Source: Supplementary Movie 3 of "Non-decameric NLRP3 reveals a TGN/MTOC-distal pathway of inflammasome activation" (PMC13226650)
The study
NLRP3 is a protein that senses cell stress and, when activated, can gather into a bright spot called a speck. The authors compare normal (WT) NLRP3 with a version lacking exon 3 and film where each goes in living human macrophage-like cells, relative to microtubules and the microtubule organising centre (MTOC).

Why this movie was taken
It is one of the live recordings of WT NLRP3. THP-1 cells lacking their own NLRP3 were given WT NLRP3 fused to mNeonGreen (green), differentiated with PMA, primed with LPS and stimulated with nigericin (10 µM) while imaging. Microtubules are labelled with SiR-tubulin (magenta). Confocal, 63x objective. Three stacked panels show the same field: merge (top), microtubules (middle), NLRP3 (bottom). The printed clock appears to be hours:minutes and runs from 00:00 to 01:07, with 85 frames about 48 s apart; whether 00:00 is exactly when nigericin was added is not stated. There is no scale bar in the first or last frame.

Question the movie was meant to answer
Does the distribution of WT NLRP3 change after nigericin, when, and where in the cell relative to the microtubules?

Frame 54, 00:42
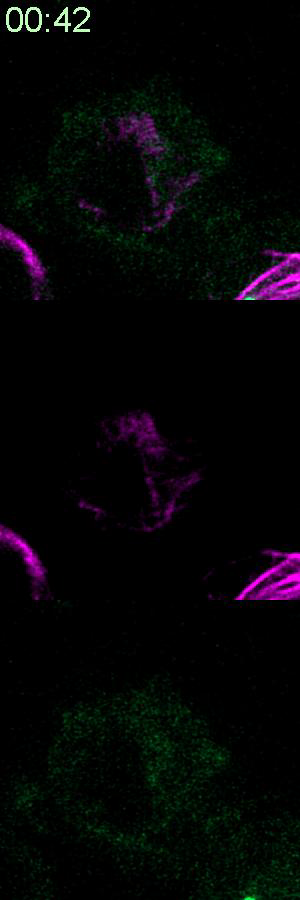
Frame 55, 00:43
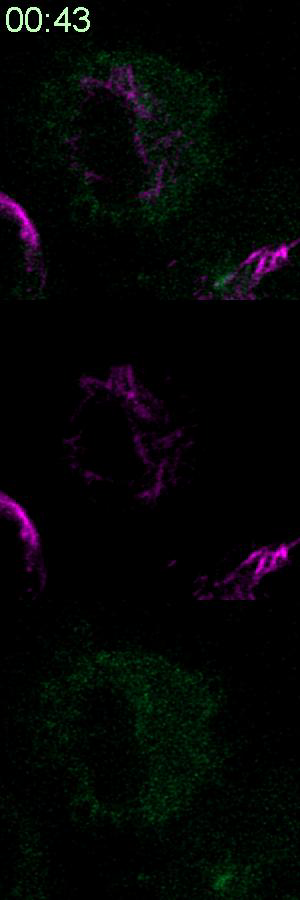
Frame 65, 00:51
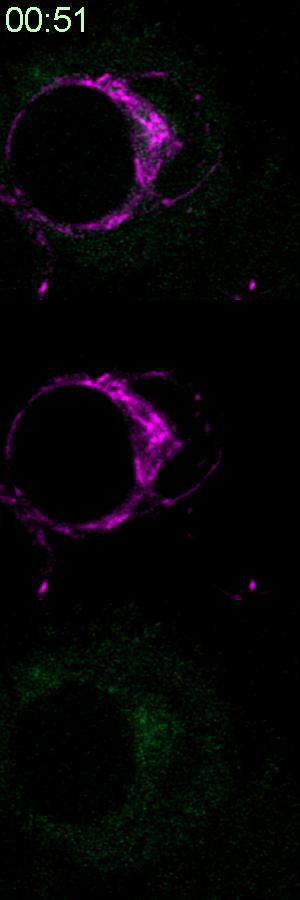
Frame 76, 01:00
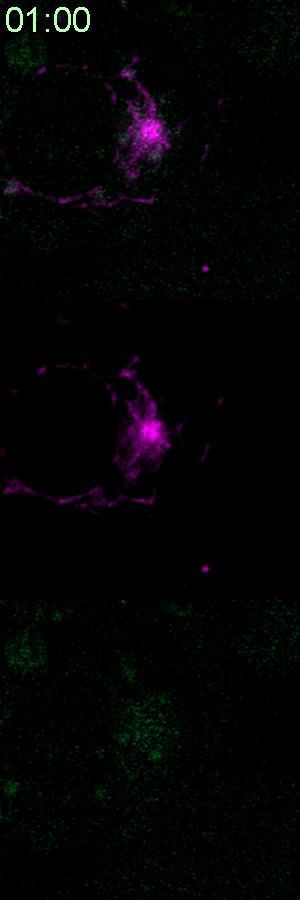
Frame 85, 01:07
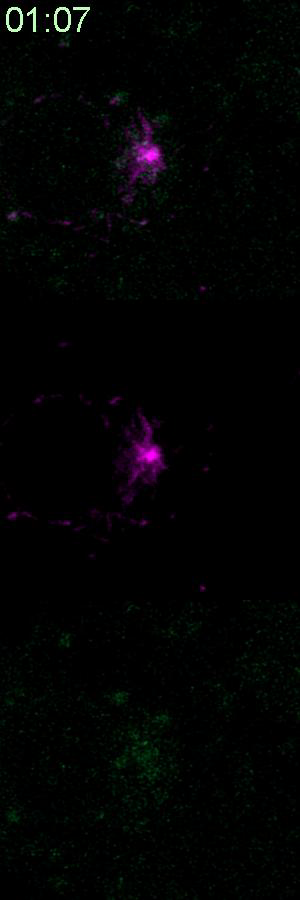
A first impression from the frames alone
A perinuclear NLRP3 cloud stays at the MTOC and does not join the distant speck. Seen: as the cytoplasmic haze sinks almost to background, a weak grainy NLRP3 cloud remains around the hub to 01:07 without condensing. It resembles the perinuclear pool at 00:00. Inference: a membrane-held or otherwise immobile fraction may be incompetent for, or inaccessible to, polymerisation, so the speck is built mainly from the cytosolic pool. This would challenge a simple picture in which Golgi-bound NLRP3 is the direct source. Thicker cytoplasm or weak tubulin bleed-through could contribute.

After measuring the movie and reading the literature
Some NLRP3 signal stays at the cell's hub
In one dying macrophage-like cell a dim, grainy and nearly motionless patch of green NLRP3-channel signal remains around the microtubule hub after the bright speck forms elsewhere, an arrangement the source paper already shows in its supplement and whose cause this movie cannot settle.

What cannot be tested comes first: no movie has a Golgi marker, a dye-only cell or tracked perinuclear NLRP3, so the nature of this cloud and its part in the speck are open. The claim rests on one cell, the only WT cell with a distal speck whose hub could be followed here.

In that cell the speck appears at the far side of the nucleus while a dim green cloud surrounds the microtubule hub. The cloud is real signal. At the end it is about ten times the cytosol (20 against 2), and after aligning on the hub the same grains recur (odd/even correlation 0.87 against 0.31 in a control patch; first half against second half of about 12 minutes, 0.79).

Is it NLRP3? Probably, but the evidence is mixed. At equal dye brightness the hub is greener than distant microtubules in 8 of 9 frames 65-73, but in many frames from 74 on there is no difference or the reverse, on few pixels, and green correlates with tubulin dye at 0.39-0.75. On the other side, fine texture matches poorly (0.33), one grain lies where dye is low, and dye fades 60% while green fades 26%. Autofluorescence has no control.

Two parts of the description need correction. A compact focus does appear on the hub at frames 67-68, as the distal speck sharpens; it may be a stalled second assembly or a focus change. And 'stays' was not followed: through most of the movie the hub is out of focus or dispersed, and it reappears as the cell swells. The early pool was broader and about four times brighter, so earlier transfer to the speck is not excluded. The speck is clipped and then leaves focus, so masses cannot be compared, and some cytosolic loss may be leakage.

No other movie repeats the geometry (0 of 3). Movie 1 leaves grains although its speck forms at the hub, so leftover signal does not mark a pool reserved from specks. Movie 4's grains could be background; movie 2 cannot test it.

The paper already contains the arrangement: Supplementary Fig. 3C, MTOC-distal, plots a speck and a separate NLRP3 hump over pericentrin, and Fig. 4A at 54 min shows the haze, without comment in the passages read. The inference resembles the authors' own model of two pools. Nigericin-induced immobilisation of part of Golgi NLRP3 is known from FRAP in HeLaM cells.

Best reading: membrane-retained NLRP3 residue, about 55%. That it cannot polymerise is untested.

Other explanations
Rivals can act together, so the percentages do not sum to 100.
1. The hub pool did feed the distal speck, or dispersed, in frames 12-63, and this is the remainder. For: hub green falls about fourfold. Against: hub SiR falls with it, so focus and bleaching explain part. About 40% as a contributor; untested.
2. Focus change and swelling make the cloud appear at frames 64-66. For: SiR jumps with green. About 90% for the onset; does not explain the fixed grains.
3. SiR bleed-through. For: pixel correlation, left arc, no discrimination after frame 73. Against: 8 of 9 frames 65-73, SiR-poor grain, SiR decays more than green. About 12% as main cause; a minor contribution likely.
4. Autofluorescence of perinuclear organelles. For: movie 4 grains and static late grains; no knockout control. Against: the early pool is much brighter. About 25% as main late signal.
5. A small second assembly at the MTOC (frames 67-68). For: peak 131 at the hub. Against: two frames only, focus changing, no ASC label. About 25%.
6. The cytosolic fall is leakage through the lysing membrane rather than recruitment. For: swelling. No SYTOX channel shown. About 50% as a contributor; untested.

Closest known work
Nearest: PMC13226650 (source, opened): same cell line and stimulus; Supplementary Fig. 3C plots NLRP3 at pericentrin with the speck elsewhere. Differs: fixed, one example, no time course. What is left as new is only that the grains stay fixed for about 12 min after the speck, and a brief hub focus, in one cell.
PMC11392533 (opened, passages): nigericin immobilises part of Golgi NLRP3, FRAP recovery 75% falling to 44%; some perinuclear NLRP3 resists re-routing; Golgi recruitment said not necessarily to indicate activation. Differs: HeLaM cells, no speck seen beside it in the passages read.
PMC9402428 (opened, passages): NLRP3 puncta on dispersed TGN proposed as the active form, then incorporated into the ASC speck. Opposite emphasis; leftover pool not found in the passages read.
PMC9810532, PMC5493753, PMC8907152, PMC13139490: abstract openings only, not opened; none states this result in what was shown.

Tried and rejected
Bleed-through as the main cause: disfavoured, not excluded. Distant microtubules are less green in 8 of 9 frames 65-73, but the same test gives no difference or the reverse in many frames from 74 on; grain and decay tests favour real green. A neighbour-cell control in movie 1 was inconclusive: green 5.7 on bright SiR at frame 60 (27 px) but 45.9 at frame 45 (540 px), where the neighbour may express NLRP3 itself. Shot noise: rejected by odd/even texture. Mass balance: abandoned, clipping and focus loss. Following the pool through frames 12-63: abandoned, no identifiable hub peak. The automatic hub finder fails at frames 60-64; those rows were not used. Delta-exon3 as membrane-free control: not usable after the speck.

